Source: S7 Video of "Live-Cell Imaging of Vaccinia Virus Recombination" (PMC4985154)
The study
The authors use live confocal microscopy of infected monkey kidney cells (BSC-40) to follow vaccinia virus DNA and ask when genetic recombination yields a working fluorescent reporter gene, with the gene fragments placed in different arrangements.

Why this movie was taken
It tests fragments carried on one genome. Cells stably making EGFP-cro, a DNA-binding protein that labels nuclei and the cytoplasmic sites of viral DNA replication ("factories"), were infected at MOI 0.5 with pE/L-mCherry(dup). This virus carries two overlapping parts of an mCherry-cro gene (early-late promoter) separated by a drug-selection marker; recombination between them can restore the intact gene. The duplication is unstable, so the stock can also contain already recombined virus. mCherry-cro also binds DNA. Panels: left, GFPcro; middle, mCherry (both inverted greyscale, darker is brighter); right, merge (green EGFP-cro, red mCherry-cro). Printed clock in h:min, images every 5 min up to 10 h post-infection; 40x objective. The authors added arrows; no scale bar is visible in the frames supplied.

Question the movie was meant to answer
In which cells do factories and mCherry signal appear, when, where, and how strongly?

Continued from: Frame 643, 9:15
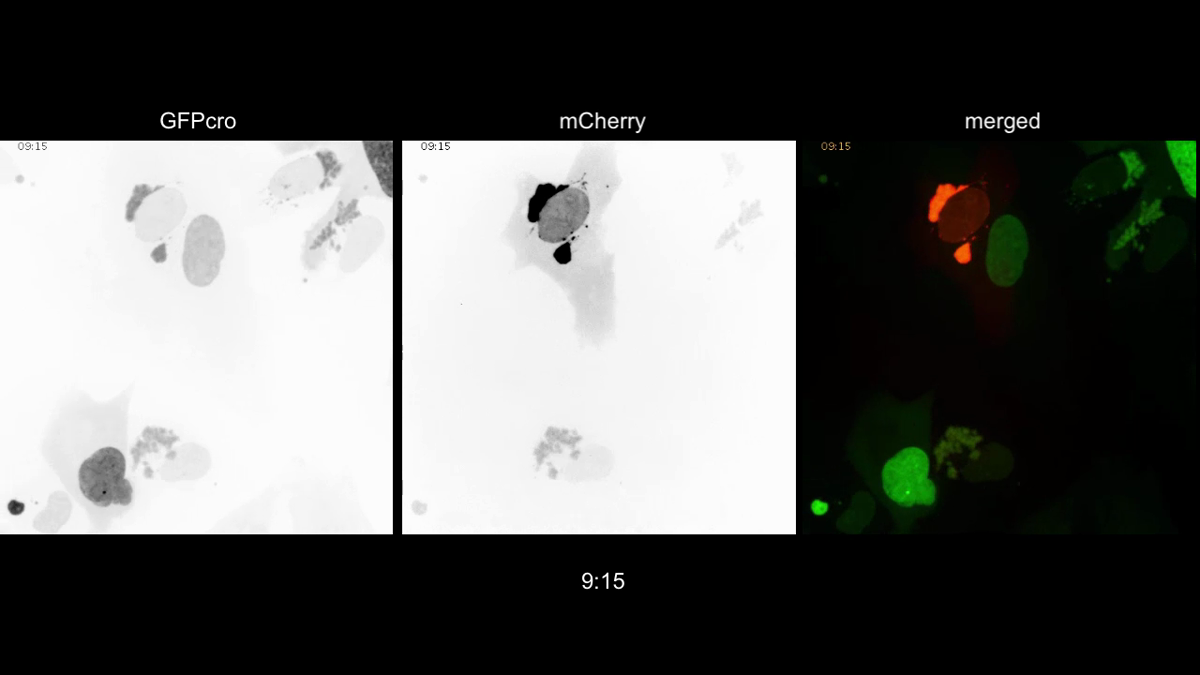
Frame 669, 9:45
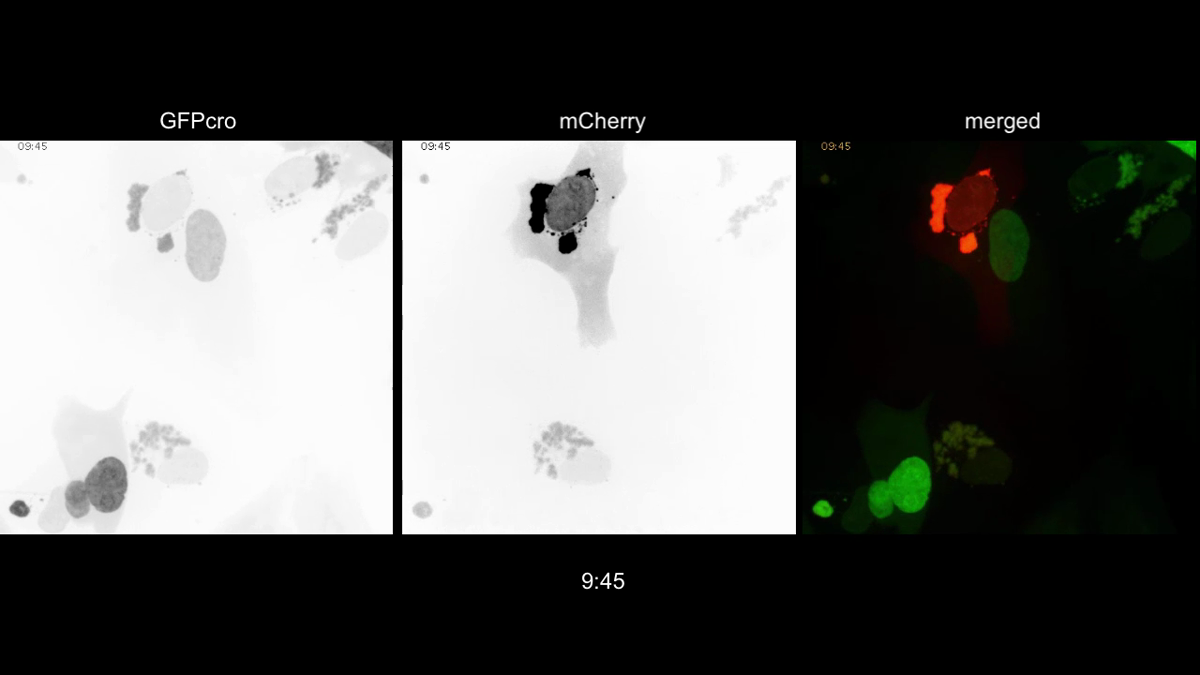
The uppermost cell now carries DNA-bound mCherry-cro all around its nucleus. The main factory draws a piece out over the top of the nucleus by about 9:25, while the rest straightens into a lumpy block. Specks increase from about 9:20 and become a beaded rim along the nuclear edge, probably viral DNA shed from dispersing factories or genomes being packaged into virions; microtubules focused near the nucleus could hold them there. Nuclear mCherry also rises, as protein still accumulates.

The lower cell's factory separates further into rounded granules, and the upper-right factories become beaded with scattered dots, yet their mCherry rises only slightly. The fourth cell's factory, still in one piece, nearly doubles its signal and approaches the lower cell's. Factory break-up therefore doesn't track reporter output, which probably depends more on how many intact genes arose and how early.

In the bright lower-left pair, the bulge moves out by 9:20-9:30 and becomes a smaller, rounded body beside the main nucleus. Its chromatin isn't condensed, so this isn't a new mitosis; it is probably the daughter nucleus of the earlier division, now past its neighbour, with paler EGFP-cro than before. The dense dots fade, and no factory appears.

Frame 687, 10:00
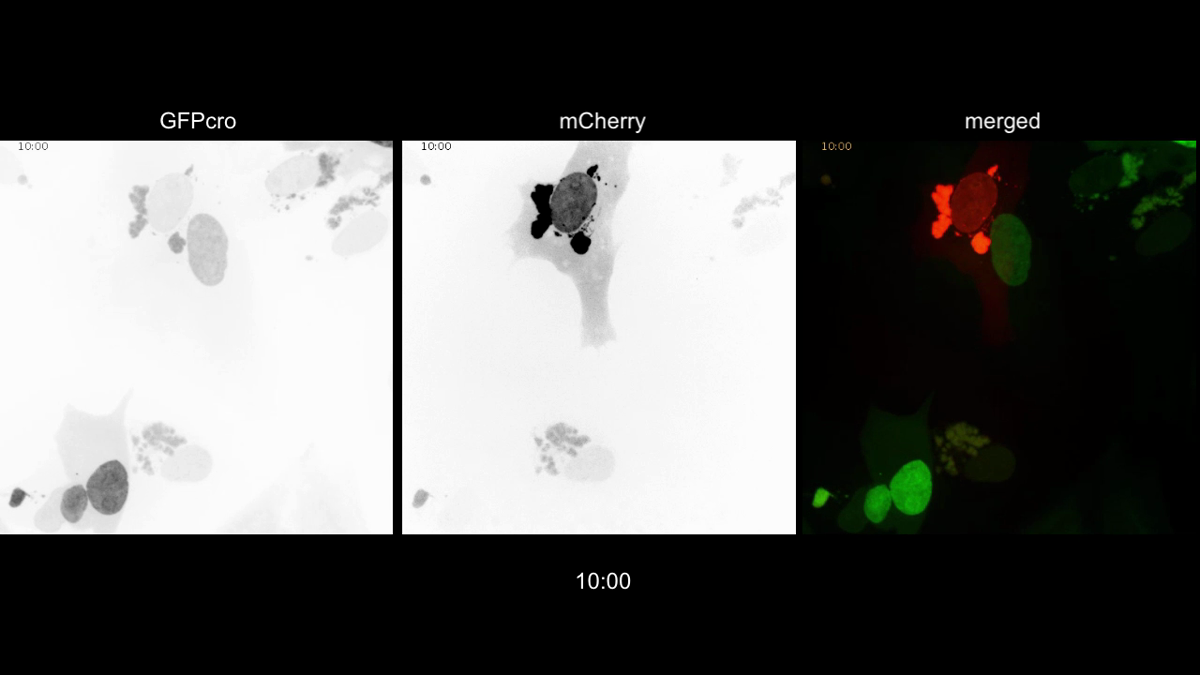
The uppermost cell ends the recording in late infection, still accumulating mCherry-cro while its viral DNA disperses. Its main factory goes from a straight lumpy block to a notched, lobed mass by 10:00, and the piece drawn over the nucleus pulls away from the nuclear edge. The smaller factory stays compact, while beads and specks persist along the nuclear rim, probably dispersed viral DNA or packaged genomes. Nuclear mCherry deepens slightly, and pale cytoplasmic spots that exclude it are probably vacuoles.

The lower cell's granular factory rearranges without a clear mCherry gain, and the upper-right factories stay faint. The fourth cell's factory keeps rising and becomes as dense in mCherry as the lower cell's, though it started over an hour later. Over the whole movie, early, strong signal in one cell fits an already recombined genome, whereas delayed signal in the lower and fourth cells fits repair during replication. Neither origin is proven.

In the bright lower-left pair, the smaller body becomes oval and separates from the main nucleus, supporting its identity as the daughter nucleus rather than a lobe, still without a factory.

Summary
Vaccinia replicates its DNA in the cytoplasm, where EGFP-cro marks accumulating viral genomes; a recombined, intact gene yields mCherry-cro, which binds the same DNA. No factory was visible at 1:10. First foci appeared in three cells around 3:05-3:20 and in a fourth, probably infected later, around 5:20-5:40. They enlarged, moved around the nuclei and sometimes joined (upper-right cell, 4:10; lower cell, 4:35-4:55). From about 6:20 many became lobed, then broke into clumps and granules, as expected when late infection disperses or packages viral DNA.

mCherry followed different courses. The uppermost cell carried a very faint nuclear haze by 3:10, labelled factories by 4:25, a climb from about 7:00 that was fastest after 7:30, and near-saturated factories by 8:00. The lower cell switched on at 6:55-7:15 and rose slowly until about 9:45. The upper-right factories gained faint signal from about 7:30. The fourth cell's factory switched on around 8:10 and matched the lower cell's density by 10:00. Meanwhile an uninfected-looking cell divided; one daughter nucleus shed a condensed fragment around 8:00 and slid across its neighbour.

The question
The movie answers the descriptive question well for cells that stay in view. Factories form beside nuclei. In the uppermost cell, mCherry is detectable along with the first puncta and becomes strong. In the lower cell it appears between three and a half and four hours after replication, in the fourth cell nearly three hours after, and both stay much weaker. Both labels mark the same factories, while mCherry also enters infected nuclei. Weak signal near the field's corners is hidden by the display ceiling, so onset in the upper-right factories may be earlier than seen.

It answers the origin of the gene only partly. Early signal favours an already recombined genome; late signal favours recombination during replication. Other work with this system describes the same two classes, the late one about 3.3 hours after factories appear (PMC9415595). Maturation time, diffusible protein and unknown input genomes prevent proof here, and the site of recombination cannot be seen. A few cells cannot give frequencies.

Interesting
1. Infected nuclei lose EGFP-cro. The lower and uppermost cells' nuclei fade roughly four- to fivefold from 2:30-3:10 to 10:00, while an uninfected-looking neighbour holds steady to 8:20 and another brightens, so bleaching is not the cause. Viral DNA may drain a fixed EGFP-cro pool while host protein synthesis is shut off (PMC7281567). Sure of the fading, less of the cause. Test: measure whole-cell EGFP with and without a replication inhibitor.

2. Factories broke up similarly despite very different mCherry levels (8:50-10:00), while the fourth cell's factory gained mCherry without breaking up. Dispersal may follow the late-infection program, not reporter load. Moderately sure. Test: block late gene expression or virion assembly and stain viral DNA and assembly proteins.

3. mCherry eventually appeared in the factories of every infected cell followed here. Perhaps many replicating genomes recombine, but at first only a small fraction of copies become intact. Low confidence, since late expression of a rare input recombinant could look alike. Test: infect with freshly plaque-purified, drug-selected virus at low MOI, then measure intact junctions over time by digital PCR in single cells.

